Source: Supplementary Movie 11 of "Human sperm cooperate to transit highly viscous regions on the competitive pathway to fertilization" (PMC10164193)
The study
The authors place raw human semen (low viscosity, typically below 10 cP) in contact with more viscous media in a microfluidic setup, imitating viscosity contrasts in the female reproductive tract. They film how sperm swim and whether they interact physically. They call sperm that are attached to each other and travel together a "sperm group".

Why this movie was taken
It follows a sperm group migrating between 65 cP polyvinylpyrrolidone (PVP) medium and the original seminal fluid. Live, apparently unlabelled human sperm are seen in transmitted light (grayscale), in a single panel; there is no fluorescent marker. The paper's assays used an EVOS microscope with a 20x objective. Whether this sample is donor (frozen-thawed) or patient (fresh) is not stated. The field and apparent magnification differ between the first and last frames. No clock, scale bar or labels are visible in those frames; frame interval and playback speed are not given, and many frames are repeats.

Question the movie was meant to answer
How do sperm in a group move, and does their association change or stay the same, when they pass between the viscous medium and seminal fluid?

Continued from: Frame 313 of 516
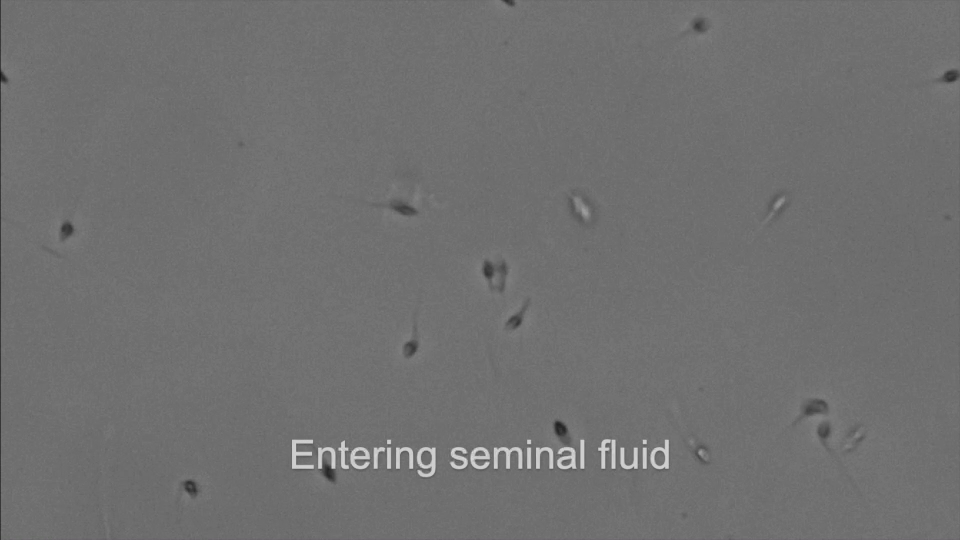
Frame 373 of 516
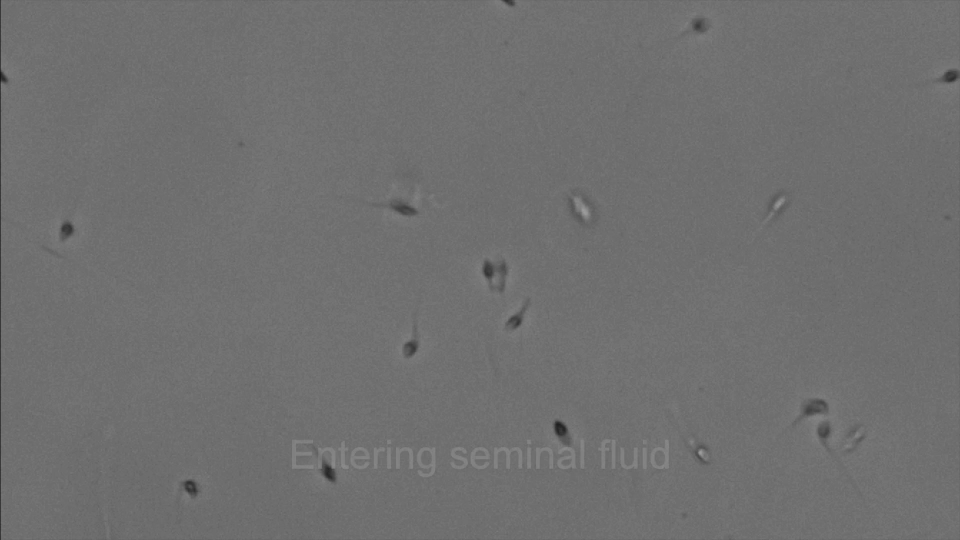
The sperm group and its neighbours did nothing new here: the movie is still held on the same image while the caption fades, and every head and every visible flagellum keeps its shape and place. Since live flagella beat several times a second, even the free swimmers would have to freeze together, so this is the same editing pause and says nothing about how the cells respond to seminal fluid.

The pair therefore reaches the announced transition still joined, its heads apart and its hind parts close together, with the third sperm just behind and facing away. When motion resumes, thinner fluid should probably allow wider, faster beating and more head yaw. That would load the bond differently, and could either shake the cells apart or, if adhesion is strong, leave them together. Separation of the third sperm first would suggest that its link is the weaker one.

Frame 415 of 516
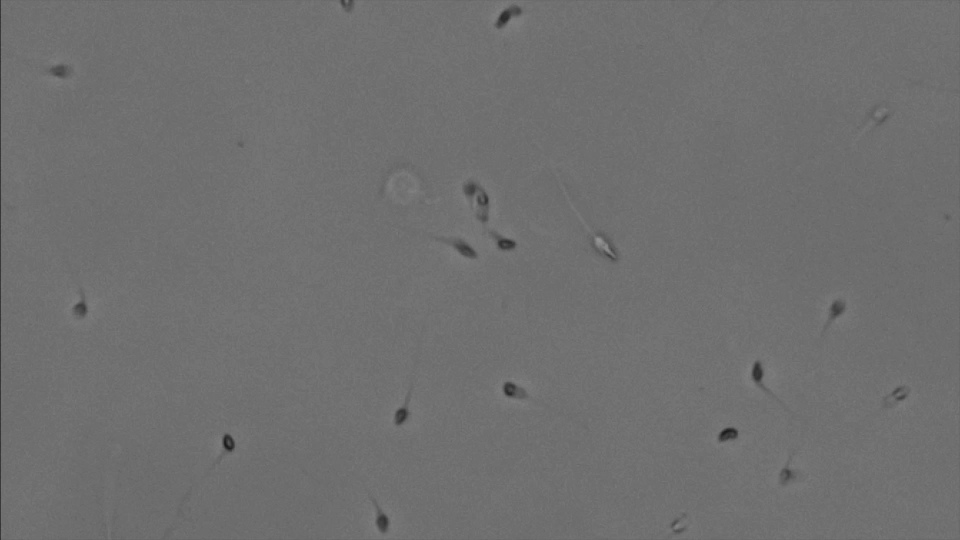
The pair keeps travelling together after the announced entry into seminal fluid, but its link begins to look looser. It advances about three to four head lengths and still rolls, yet its heads no longer keep level: one slides most of a head length ahead of the other, and the spacing becomes slightly wider than in earlier open views, before they close up again. The pale body stays at the base of the rear head. This could be early slippage of the bond or an unusual view of the roll.

The bent sperm travels almost exactly as far, head pointing backward and flagellum trailing. It swings round so that its midpiece, at first angled past the pair, reaches the pair's hind end. That is a possible adhesion site, although its own thrust already explains the matched progress.

Free swimmers cover roughly three to four head lengths, so the group is not slower. Neither gains obvious speed, and no boundary is visible, so the lower resistance rests on the caption. Elsewhere, two touching sperm swim apart: contact alone still does not bind them.

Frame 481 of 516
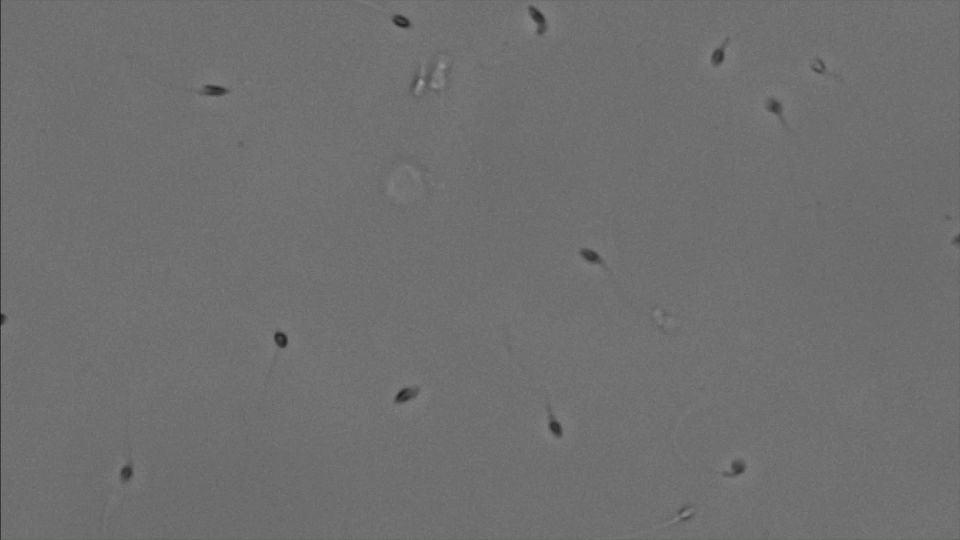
The group comes apart within the field captioned as seminal fluid: the bond between the original pair fails while the rear partner and the bent sperm stay close. The heads slide past each other, then the leading sperm draws ahead and swims off alone with a straight tail trailing, until several head lengths separate them and it leaves the view. It keeps at least its earlier speed, like the free swimmers. The pale body stays with the rear partner, so it probably belongs to that cell, as a looped midpiece or retained cytoplasm.

The rear partner first moves at about four-fifths of the leader's speed, with the bent sperm following a short gap behind. It falls below half once the bent sperm closes up, presses against its hind end and turns to lie alongside. Extra drag or poorly aligned beats would explain the slowing. Both cells turn pale, probably because they leave the focal plane together, which blurs their junction.

Wider, stronger beating in thinner fluid could have pulled the pair apart, but one separation cannot distinguish this from a naturally weak bond. Nearby, one swimmer crosses another and continues unimpeded, probably at a different depth.

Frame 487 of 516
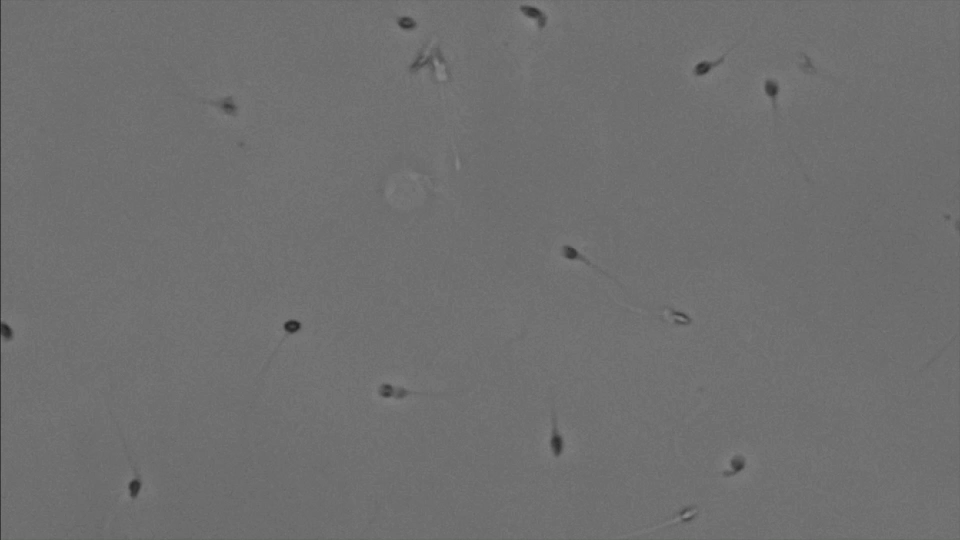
The rear partner and the bent sperm stay in contact, so this newer association survives at least a little longer in the field captioned as seminal fluid. They go from two pale bodies side by side to a splayed V whose narrow ends meet at the front, while moving a little under one head length. The bent sperm's head forms the rear of one arm and its forward-pointing midpiece meets the partner near the V's tip, so the contact probably lies at its bend. Faint flagella trail behind, but both cells remain too far out of focus to locate the bond or assign every tail.

Free swimmers cover about one head length, so the slowing I described is less marked here. Near the centre, two sperm whose tails nearly overlap swim apart in opposite directions, another sign that tail proximity alone does not bind. The two-lobed swimmer below the group shows only one tail, so it may be a single sperm with retained cytoplasm.

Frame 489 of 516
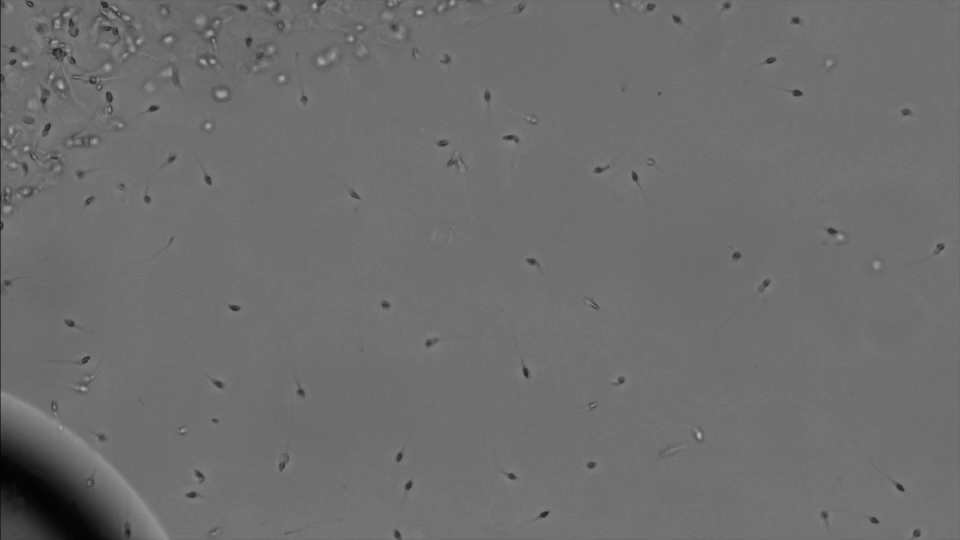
The rear partner and the bent sperm still form a splayed V, so their contact holds, but no real swimming can be judged here. The same neighbours surround them at about half the size because the view has zoomed out, and every cell then keeps its place.

The wider view shows where the group is: in an open area where nearly all sperm are solitary and point many ways, with no shared heading. The sperm that left the group is probably the lone cell several head lengths ahead of the V, since it lies where its last speed and heading would have taken it. A crowded patch of sperm, round cells and debris begins roughly ten or more head lengths from the two cells. It could be cell-rich seminal fluid, or a clump of incompletely liquefied semen. If its edge marks the fluid interface, the group may be in a mixed or diluted zone rather than undiluted semen, so my link between its breakup and lower resistance is less secure. The dark curved edge is probably a bubble or device wall, not a PVP boundary.

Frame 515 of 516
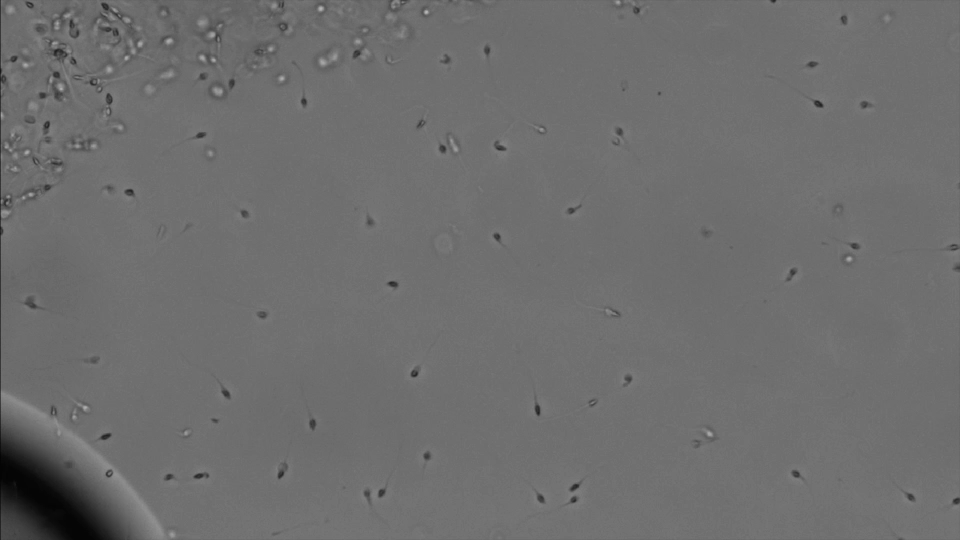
The last association breaks up as the movie ends. The rear partner and the bent sperm run into a nearly stationary lone sperm just ahead. The bent sperm slides from its partner across the lone cell's head and moves off on the far side, ending about three head lengths away. The rear partner, still recognisable by its long pale body, advances only one to two head lengths and is left beside or touching the lone cell, which has barely moved. The collision may have levered the weak contact open, though release by chance is possible. The probable former leader, swimming alone, covers about four head lengths in the same time, so the two cells were slowed by their contacts.

Elsewhere, two lone sperm meet head-on and overlap, too late to judge adhesion. Many cells in the crowded patch stay fixed, and its border does not advance, which fits a clump of unliquefied semen or settled cells better than an actively mixing fluid front. Overall, the association outlasted the viscous swim but disbanded fully in the field captioned as seminal fluid. Whether lower viscosity caused the breakup remains unproven.

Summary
Human sperm swim by dynein-driven flagellar bending, so a joined group moves by the combined thrust of its tails. In 65 cP PVP (captioned by frame 7), two sperm travelled as one unit while inert round cells stayed put. Their heads repeatedly opened and stacked, probably because the pair rolled about a shared axis, with the bond probably near the necks or midpieces. Several free swimmers matched or outran the pair, so attachment gave no evident speed gain (frames 1–141). The view was moved between about frames 111 and 210, but the same pair can be followed through it. Around frames 205–221 a passing swimmer left a third sperm beside the pair. This cell, its head pointing backward, had been moving by itself from frame 1 and probably swims with a sharply bent neck or midpiece. It then accompanied the group.

The caption announced seminal fluid by frame 307, and the image was held until about frame 386. The pair and its companion were still together at frame 415, although the two heads had begun to slide out of level. The leading sperm pulled away around frames 421–431 and swam off alone. The rear partner and the bent sperm then pressed together and slowed. They separated after running into a nearly stationary sperm at about frames 491–505.

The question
The movie answers this partly. In PVP, group members advance together and roll with fairly stable relative positions, at roughly the speed of free sperm or slower. After the captioned entry into seminal fluid, the association persists at first, then disbands: the original pair parts by about frame 431, and the remaining two cells by about frame 505. Attachment is therefore reversible and is not lost immediately on entry. Lower viscosity may have promoted release: in simulations, head yaw and transient pulling in thin fluid oppose sperm clustering (PMC6197292). But this is one group, with no visible fluid boundary, no obvious change in swimming speed and no matched group kept in PVP. The return journey into PVP is not shown.

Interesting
1. A sperm with its head pointing backward travelled neck first, alone and untouched (frames 1–20, 159–171) and then with the group (frames 221–489). A short stub led, and a thin flagellum trailed behind its head (frames 90–108, 232–302). It is probably a bent-midpiece sperm under its own power and not a towed passenger; I am fairly confident of the self-propulsion, less so of the exact bend. High-speed imaging with membrane and midpiece dyes would test this, and whether bent or cytoplasm-bearing necks snag on other sperm more often.

2. Contact rarely led to lasting association: sperm brushed, crossed or overlapped and swam on (frames 61, 117, 185–193, 213–221, 415). Binding may depend on surface state, such as bound seminal proteins or acrosome status, though some crossings were probably at different depths. Three-dimensional tracking with acrosome and viability stains would separate these.

3. Two crossed sperm barely advanced until one swung round and the tail angle roughly halved; they then travelled between their two headings (frames 117–201), but one drew ahead and they parted by about frame 217. Alignment may convert a collision into shared travel without making it last. I am moderately confident, from one clear case. Measuring tail angle, speed and contact time in many pairs across viscosities would test it.

